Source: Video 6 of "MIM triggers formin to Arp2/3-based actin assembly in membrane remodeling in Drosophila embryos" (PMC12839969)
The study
The authors deplete, overexpress and truncate Drosophila MIM (DMIM) in syncytial blastoderm embryos, where nuclei divide rapidly beneath a shared plasma membrane that forms apical caps and furrows, and examine actin, membrane shape and endocytosis.

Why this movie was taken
It belongs to a set comparing full-length DMIM with versions lacking particular domains. This living embryo expresses DMIM-IBAR-CD-GFP, which keeps the I-BAR and central domains but lacks the C-terminal, actin-monomer-binding WH2 domain, driven by maternal Gal4. Gray is the GFP signal of this protein; there is no separate membrane or DNA marker. Confocal imaging in nuclear cycle 12, from interphase to metaphase. The large panel is a grazing (face-on) section; the strips above and to the right appear to be side (sagittal) views, and the black corner is empty. The printed clock (min, sec) runs from 00:00 to 14:27 over 18 frames, about 51 s apart if evenly spaced. Scale bar 5 µm.

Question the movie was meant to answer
Where is DMIM without its WH2 domain located during the nuclear cycle, and does its distribution change over time?

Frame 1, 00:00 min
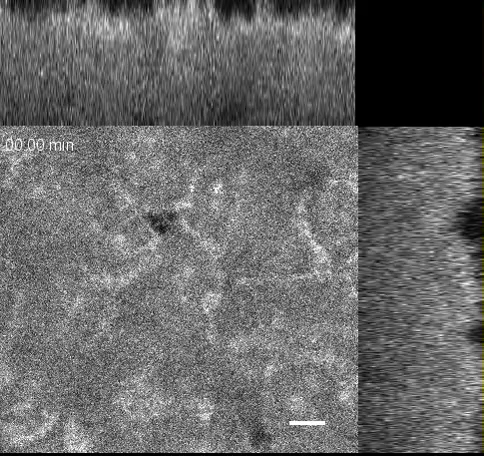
The embryo here is a syncytium, with thousands of nuclei sharing one cytoplasm just under one plasma membrane. In blastoderm embryos generally, each interphase nucleus and its centrosomes organise an actin-rich apical cap, thrown into villus-like folds. As the cycle proceeds, the caps expand until neighbours meet, and the membrane between them extends inward as furrows that separate adjacent spindles at metaphase. Arp2/3 and formin actin assembly, together with endocytosis, remodel this membrane. DMIM's I-BAR domain is expected to bind phosphoinositide-rich, curved membrane, while its WH2 domain binds actin monomers. DMIM-IBAR-CD-GFP therefore asks whether the protein can find caps and furrows, and follow their cycle, without that monomer-binding site.

At the start, presumably early interphase of cycle 12, the truncated protein is mostly diffuse in the cytoplasm, with weak enrichment near the surface: the side views are brighter apically and fade with depth, though light loss in deep tissue could contribute. Faint, broken arcs and a few patches probably mark borders of young caps and folded membrane. The dark pocket where several arcs converge, matched by notches in the surface in side view, is probably space outside the embryo dipping between bulging caps. No continuous furrow network is evident yet.

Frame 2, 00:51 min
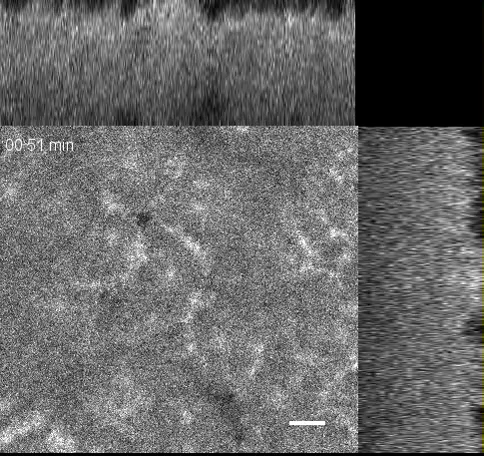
The cortex keeps its cap borders while the surface between them remodels slightly. The arcs around the pocket and the angled border on the far side of the field have lasted 51 s and moved the same way together by roughly 2 µm, so they are probably real membrane structures carried by cortical movement or embryo drift rather than noise. One arc leading away from the pocket is now straighter and more distinct, which would fit neighbouring caps pressing together and stacking folded membrane that the I-BAR domain can bind.

The pocket itself has shrunk to a small spot. The caps on either side are probably bulging toward each other and closing the gap, although a slightly deeper optical section would look similar. The side views still show surface notches but no bright line running inward, so furrow ingression is not detectable. Most DMIM-IBAR-CD-GFP remains diffuse in the cytoplasm, with only weak, patchy recruitment at the borders.

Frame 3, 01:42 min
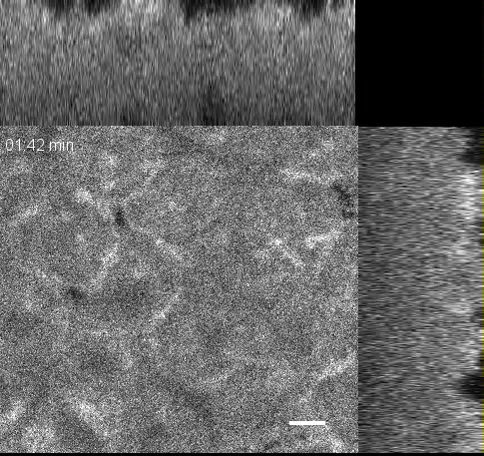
The embryo is building its interphase layout, as nuclei begin to appear and truncated DMIM marks the contacts between caps more clearly. Faint dark discs show under a few caps and one weak shadow in a side view, probably young nuclei that are starting to exclude the protein. Short, linear segments have replaced many of the blurred patches, and several radiate from the first pocket or run toward a second dark gap nearby, partly outlining caps. Another gap has appeared at the far edge, and the side views show broader, deeper notches flanking bright, domed surface. This fits caps bulging outward, probably pushed by Arp2/3-driven actin growth, and leaving gaps where several meet.

The whole cortex has moved about 3.5 µm further in the same direction as before, with caps keeping their neighbours. The first pocket travels with it and has stopped shrinking, holding at about 1.5 µm² but slightly longer.

The recruitment suggests that the WH2 domain is not essential for reaching cap borders, probably because the I-BAR domain binds the folded membrane there. Double membrane at contacts could add to the signal. The network remains broken, the cytoplasmic pool is still large, and no furrow line extends inward.

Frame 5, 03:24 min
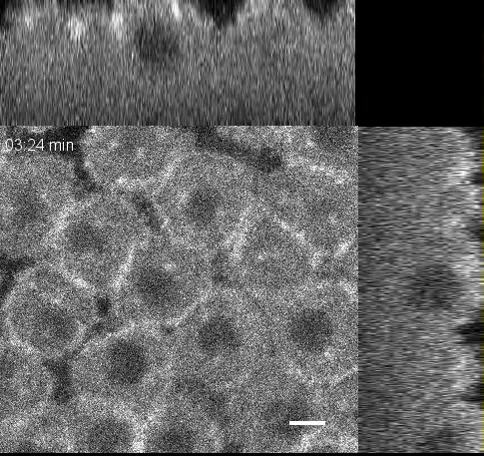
The embryo now shows clear interphase organisation, with a rounded cap over each nucleus and truncated DMIM concentrated along the cap margins. Dark discs about 5 µm across, beneath most caps, are most likely nuclei that exclude the protein; the central one now holds about half the signal of the cytoplasm around it. They sharpened over two steps, both face-on and in side view, so the nuclei are probably re-formed after the previous mitosis, swelling and regaining their transport barrier.

The cortex has meanwhile swung back about 3.3 µm, opposite to its earlier movement and along the same axis. Syncytial nuclei are known to move collectively along the embryo's long axis after the mitotic waves of metaphase and anaphase (PMC3813724), so this is probably the recoil from the last division, though I cannot rule out embryo drift.

The caps also bulge further apart. Channels lengthen and widen between several of them, and the side-view notches deepen to V-shaped clefts, which fits growing caps, probably driven by actin assembly.

DMIM-IBAR-CD-GFP follows this change: its separate segments now join into curved outlines, strengthening the case that WH2 is dispensable for reaching margins. Side views show short bright patches near the surface, probably shallow cap borders rather than long furrows. The cytoplasmic pool remains large.

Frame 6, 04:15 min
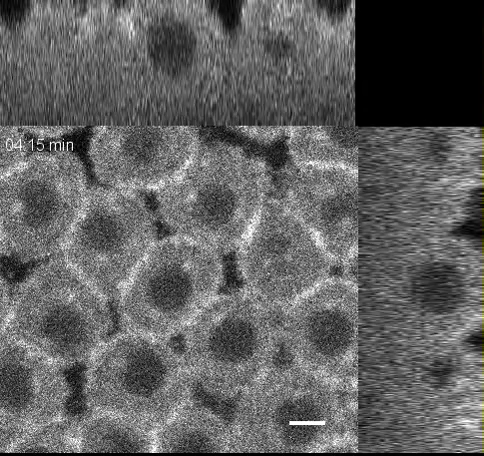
The nuclei are enlarging and the caps over them rounding into discrete domes, as expected of an embryo moving further into interphase. The central nucleus widens in one side view from about 6.1 to 6.7 µm and in the other from about 6.6 to 7.3 µm, grows taller, and falls from about half to two-fifths of the cytoplasmic signal. Nuclear import and swelling are therefore likely, with truncated DMIM shut out more completely. The cortex drifts on by about 1.7 µm, more slowly than before.

The caps leave sharper, deeper gaps between them. The large upper gap roughly doubles in area to about 31 µm², and compact gaps open where several caps meet, while some channels between pairs narrow or break up. The central cleft in side view becomes narrower but deeper. This fits domes that bulge up and press together along their sides, leaving space at corners. The nuclei stay at the same depth, so a focus shift is unlikely to explain it.

DMIM-IBAR-CD-GFP follows this geometry, almost encircling the central cap, so its margin recruitment continues without WH2. Side views still show clefts but no long labelled furrow, and the cytoplasmic pool remains substantial.

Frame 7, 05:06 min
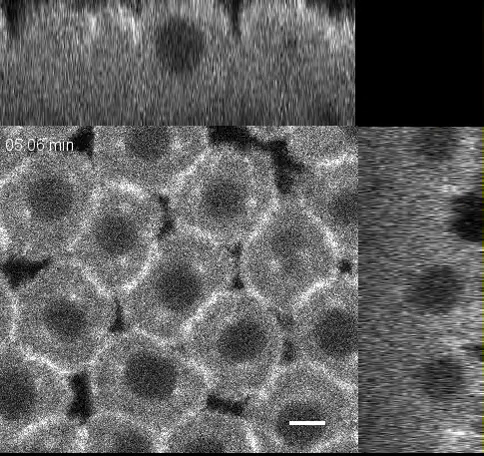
The caps are now packing into a polygonal mosaic as neighbours press together, and truncated DMIM condenses from broad margins into narrower, straighter lines along many of their contacts. The upper-left neighbour of the central cap gains a labelled border on the side facing it, and the next cap below is almost fully outlined. The slot on the central cap's other side pinches into two small holes, and its cleft in side view narrows to a slit with little change in depth. Expanding caps would zip together this way, probably concentrating I-BAR-bound membrane at their contacts. Closure is uneven, since several corner gaps persist and the large upper gap still grows, to about 41 µm².

Oblique bright streaks now flank a neighbouring dome in side view, probably its sloping lateral membrane or the start of a furrow, so recruitment without WH2 seems to extend below the surface. The central nucleus holds near 7 µm wide in side view, so its own swelling has probably slowed. Its neighbours still grow face-on, from about 5.1 to 5.6 µm on average, and exclude DMIM-IBAR-CD-GFP more strongly while staying at the same depth, so nuclear growth continues across the field. The protein remains abundant in the cytoplasm.

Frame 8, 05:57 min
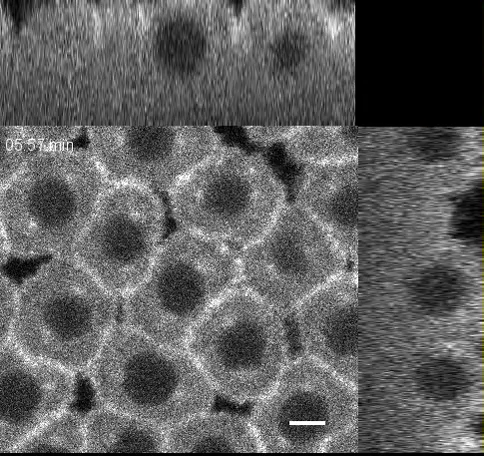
The caps are sealing against one another, and truncated DMIM moves into the new contacts. The slot beside the central cap has closed face-on and a labelled border runs in its place. In side view its deep slit shrinks to a shallow surface notch, with a bright patch of DMIM-IBAR-CD-GFP just below. The cleft has probably zipped shut from its base upward, bringing two membranes together where the I-BAR domain can bind, although the doubled membrane alone would raise the signal. A cleft in the other side view also disappears. Closure remains uneven: several corner gaps shrink, but the larger ones persist and two small holes between one pair of caps join into a slit.

The upper-left neighbour of the central cap is now almost fully ringed, so recruitment without WH2 keeps spreading along margins. The label at contacts is still short in depth, about 3–4 µm beside the central nucleus, fitting shallow furrows at most. The nuclei keep swelling: the central one widens to about 7.4 µm, and those in the field reach about 6 µm face-on while excluding the protein more strongly. A neighbouring nucleus that was barely visible in side view is now nearly 6 µm wide there. The cortex moved only about 0.3 µm, so this nucleus has probably swollen, or risen, into the section.

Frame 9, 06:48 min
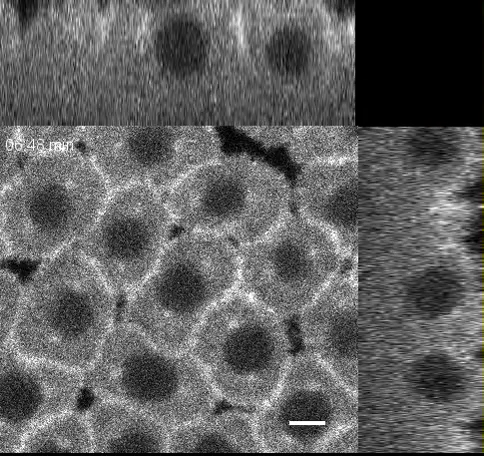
The caps continue to zip together, and shallow furrows now probably begin to form beneath the sealed contacts. In side view, the bright patch beside the central nucleus has become a nearly continuous line about 6 µm long that ends just below the nucleus's midplane, while the notch above it has almost disappeared. Fainter streaks appear at neighbouring borders, making this the clearest sign so far of truncated DMIM following membrane inward, although slight drift could align a sloping border with the section.

The slot between the central cap's two upper neighbours closes along most of its length, leaving a small hole. The matching deep cleft in the other side view becomes two shallower notches with DMIM-IBAR-CD-GFP concentrated beneath them, repeating the earlier sealing pattern. Several corner gaps also shrink, but the large upper gap becomes continuous, so packing remains uneven.

Thus loss of WH2 prevents neither margin nor probable early furrow recruitment. The nuclei still exclude the protein and lengthen along the inward axis to about 9 µm, and the neighbour that appeared late in side view catches up, so this is still interphase growth with no visible sign of mitosis.

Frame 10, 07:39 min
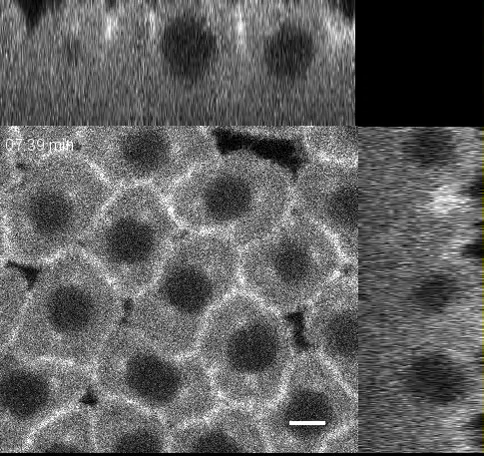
The caps are completing their seals at corners as well as along sides, joining into a more continuous network that truncated DMIM marks. The small hole left between the central cap's two upper neighbours and the hole farther along its upper margin are both nearly gone. A sharp, strongly labelled border now separates those two neighbours. A corner gap below the central group also closes. The large upper gap and the one to the right persist, so packing remains locally uneven.

In side view, the labelled line beside the central nucleus becomes brighter and crisper but spans only about 5 µm, no deeper than before. Short lines at two neighbouring borders sharpen as well. More contacts therefore appear to have shallow furrows, probably as paired membranes straighten and align, without clear deepening. Sideways drift could sharpen some of these lines.

DMIM-IBAR-CD-GFP thus keeps following maturing borders without WH2, though much remains cytoplasmic. Nuclei are still enlarging slightly, stay round face-on and exclude the protein, so mitotic entry is not evident.

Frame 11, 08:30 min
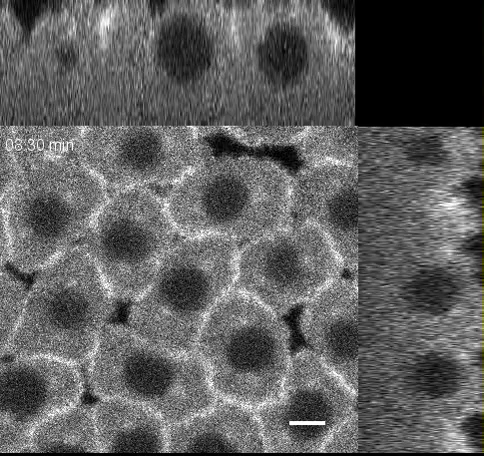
Cap packing pauses and shifts rather than advancing, so the sealing is locally reversible. The slit at the central cap's left corner opens from about 1 to 7 µm², a compact gap nearly 3 µm across, the gap to its right widens, and a faint hole returns between its two upper neighbours. The large upper gap meanwhile loses about a fifth of its area, so total open space hardly changes. In side view a fresh surface notch forms beside the central nucleus, and another at the edge widens. The nuclei lie only slightly deeper than before, so a shallower section relative to the surface could enlarge some gaps, but it would not open one while shrinking another. Caps probably still bulge and relax as cortical actin tension fluctuates, although drift could bring some notches into the side section.

Truncated DMIM stays on the long contacts. In side view its line right of the central nucleus fades, while another border brightens and a streak underlies the widened notch. Shallow furrows thus vary without consistent deepening. Nuclei remain round and exclude DMIM-IBAR-CD-GFP as strongly as before, so mitosis is not evident.

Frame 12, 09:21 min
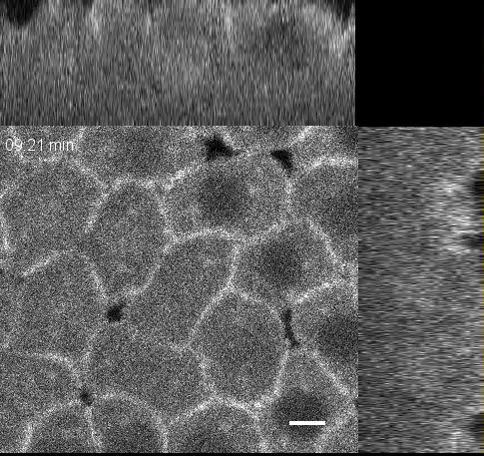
The embryo is entering mitosis: most nuclei have stopped excluding truncated DMIM within one interval. The central nucleus vanishes face-on and in both side views, so a focus shift cannot explain it. Its envelope has probably become permeable, as in the semi-open mitosis of *Drosophila* embryos, letting cytoplasmic protein mix in. The loss is graded: nuclei on the left have disappeared, while several toward the right and upper right remain as shadows, some faint. This fits a mitotic wave crossing the shared cytoplasm, probably driven by Cdk1 activity.

The caps also reseal, reversing the previous opening. The large upper gap splits into two corner holes, and most other gaps shrink or close. DMIM-IBAR-CD-GFP follows this change without WH2, marking thinner, smoother borders around the central cap, though some contacts on the left stay broken. Side views show several short lines descending from the surface, but no clear furrow deepening yet.

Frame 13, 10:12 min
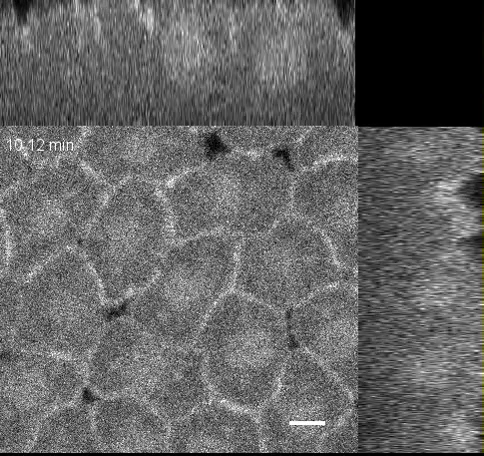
The mitotic wave has now crossed the whole field, and the nuclear regions have gone from excluding truncated DMIM to slightly concentrating it. The nuclei toward the right that were still dark at 09:21 have all lost their shadows, and hazy bright patches sit near the centre of most caps. Both side views show matching rounded bright zones, roughly 6 µm wide and about 30% brighter than the cytoplasm beside them, so the reversal is not a face-on focus effect. These are probably forming spindles. In mitotic *Drosophila* embryos, membranes surrounding the spindle keep out yolk and organelles, so soluble proteins can accumulate there; specific binding to spindle components is possible but not shown.

DMIM-IBAR-CD-GFP still marks the cap borders without WH2, but many contacts look fainter and more broken, perhaps because the furrows are rearranging or label has left the membrane. Sealing continues: the slit on the right shrinks by about two-thirds, the two upper gaps shrink slightly, and the corner gap left of centre flattens and grows paler. The side views show short border streaks but no clear furrow deepening.

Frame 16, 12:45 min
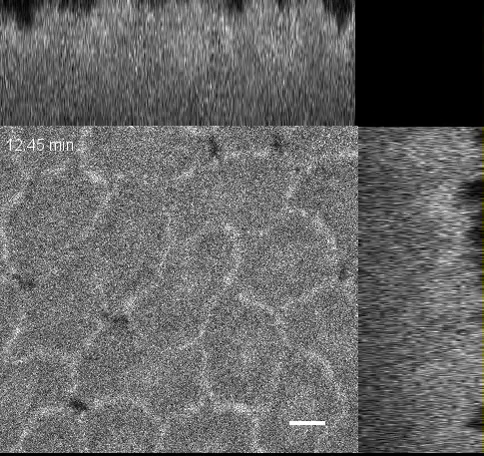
The embryo is moving further through mitosis, probably through metaphase, and truncated DMIM is becoming more evenly spread. The rounded bright zones under the caps fade in the side views as well as face-on, so focus alone does not explain it. The spindle regions have probably changed shape or lost part of the cytoplasmic pool they held. Overall brightness does not fall, so bleaching is unlikely to be the cause.

DMIM-IBAR-CD-GFP stays on the cap borders, but they are now at their faintest since mitotic entry, and many are broader and more broken. The side views show only short, diffuse streaks, although metaphase furrows in these embryos normally reach 6–9 µm (PMC4359736). Without a membrane marker, I cannot tell whether furrows stay shallow or the protein leaves them.

Packing remains dynamic: the slit on the right closes and a labelled border replaces it, the two upper gaps shrink, yet new corner gaps open at the left and right edges and persist. The surface in side view grows more scalloped, probably as caps change shape.

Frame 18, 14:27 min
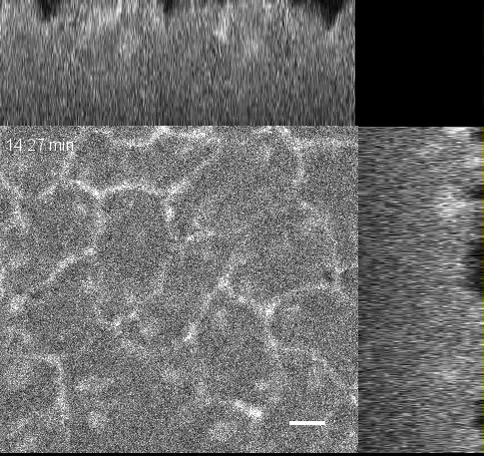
The truncated DMIM returns to cap borders, then the network begins to break up. At 13:36 nearly continuous, bright lines outline elongated, polygonal caps, so the earlier dimming was neither permanent loss of binding nor simple bleaching. Nuclear exclusion was lost four to five minutes earlier, so the embryo may be leaving metaphase; the return could reflect renewed membrane binding, or closely paired furrow membranes offering the I-BAR domain more surface. Most corner gaps vanish face-on while side-view notches persist, so a slightly deeper section could contribute.

By 14:27 many borders fade or fragment, especially toward the lower left, while others stay sharp. Hazy patches 2–3 µm wide appear inside caps, some apparently at opposite ends of one cap; bright spots about 5–8 µm down in side view were already present at 13:36. These may be spindle-pole regions, or newly forming caps; without a DNA marker I cannot tell. Furrows normally retract from anaphase (PMC5786337), which could explain the border loss. The whole cortex also moves about 1.4 µm together, having been nearly still through interphase and earlier mitosis. Collective movement is known to follow metaphase and anaphase (PMC3813724), so this too fits an embryo passing metaphase.

A side-view border streak of about 4 µm persists, so border binding at this stage does not need WH2, but deep furrow labelling never becomes evident.

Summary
The syncytial embryo divides its nuclei beneath one shared membrane, which it shapes into an actin-rich cap over each nucleus and borders that fold inward as furrows. At 00:00, DMIM-IBAR-CD-GFP is mostly diffuse, with faint, broken arcs. The cortex shifts about 6 µm one way by 01:42 and then swings back, probably recoiling from the previous division. By 03:24, nuclei excluding the protein sit under domed caps separated by clefts, and label gathers at cap margins. From 04:15 to 08:30 nuclei swell; the central one widens from about 6 to 8 µm. Caps pack together, many clefts close as labelled contacts form, and side views show border lines about 5–6 µm long. One corner gap reopens at 08:30 while others shrink. At 09:21, most nuclei stop excluding the protein, probably because their envelopes become permeable at mitotic entry; by 10:12 all have, and the presumed spindle regions are about 30% brighter than their surroundings in side view. Borders dim and fragment through 12:45, form a nearly continuous network at 13:36, then fragment unevenly by 14:27 as the cortex moves again. The I-BAR domain probably holds the protein on border membrane while actin and trafficking reshape it.

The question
DMIM without WH2 occupies the cytoplasm and cap borders, and its distribution changes with the cycle: weak arcs (00:00), margins (03:24), sharper contacts with short furrow-like streaks (06:48), loss of nuclear exclusion with borders retained (09:21), faint borders (12:45), a renewed network (13:36) and patchy borders (14:27). WH2 is therefore not essential for border recruitment, although endogenous full-length DMIM, if present, could help. The study's companion movies sharpen this. Full-length DMIM-mCherry loses its visible borders soon after nuclear exclusion ends and regains some about four minutes later, while the I-BAR domain alone stays bright on borders throughout. The truncated protein falls between: it dims but never fully leaves. WH2 may thus help release DMIM from membrane in metaphase, though these are single embryos with different tags and noise. Labelled lines end about 6–8 µm below the top of the side view, whereas the membrane marker tGPH in a control embryo traces furrows to about 10 µm below the surface; without a membrane marker here I cannot separate short furrows from unlabelled deeper membrane. Mitotic stages are inferred without DNA.

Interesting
1. Clefts between caps close and locally reopen (06:48–09:21). At 08:30 one corner gap opens from about 1 to 7 µm² while the largest shrinks, leaving total open area unchanged; it then falls by more than half at 09:21. Caps may bulge and relax as actin growth and cortical tension change, or the truncated protein may weaken packing. I am confident of the gaps, unsure of the cause. Film membrane and actin markers in control, full-length and truncated embryos at matched expression.

2. Nuclear exclusion fails earlier on one side (09:21), then spindle regions brighten (10:12). This suggests a mitotic wave, then accumulation of soluble protein around spindles. The companion CD-WH2 protein, which is cytosolic and lacks the I-BAR domain, brightens in the same place, so membrane binding is not needed, though the shared central domain could contribute. I am fairly confident of the order, less of the mechanism. Co-image histone and an inert GFP of similar size; similar brightening of the inert protein would argue against specific binding.

3. Border label dips (10:12–12:45), recovers (13:36) and fragments while hazy patches appear inside caps and the cortex moves about 1.4 µm (14:27). Full-length DMIM also returns to borders late, so membrane binding may be low in metaphase and recover as metaphase ends, only less completely suppressed without WH2. I am moderately confident, since focus and furrow remodelling could contribute. Measure GFP relative to a membrane marker through full depth, with tubulin and histone, and use FRAP for turnover.

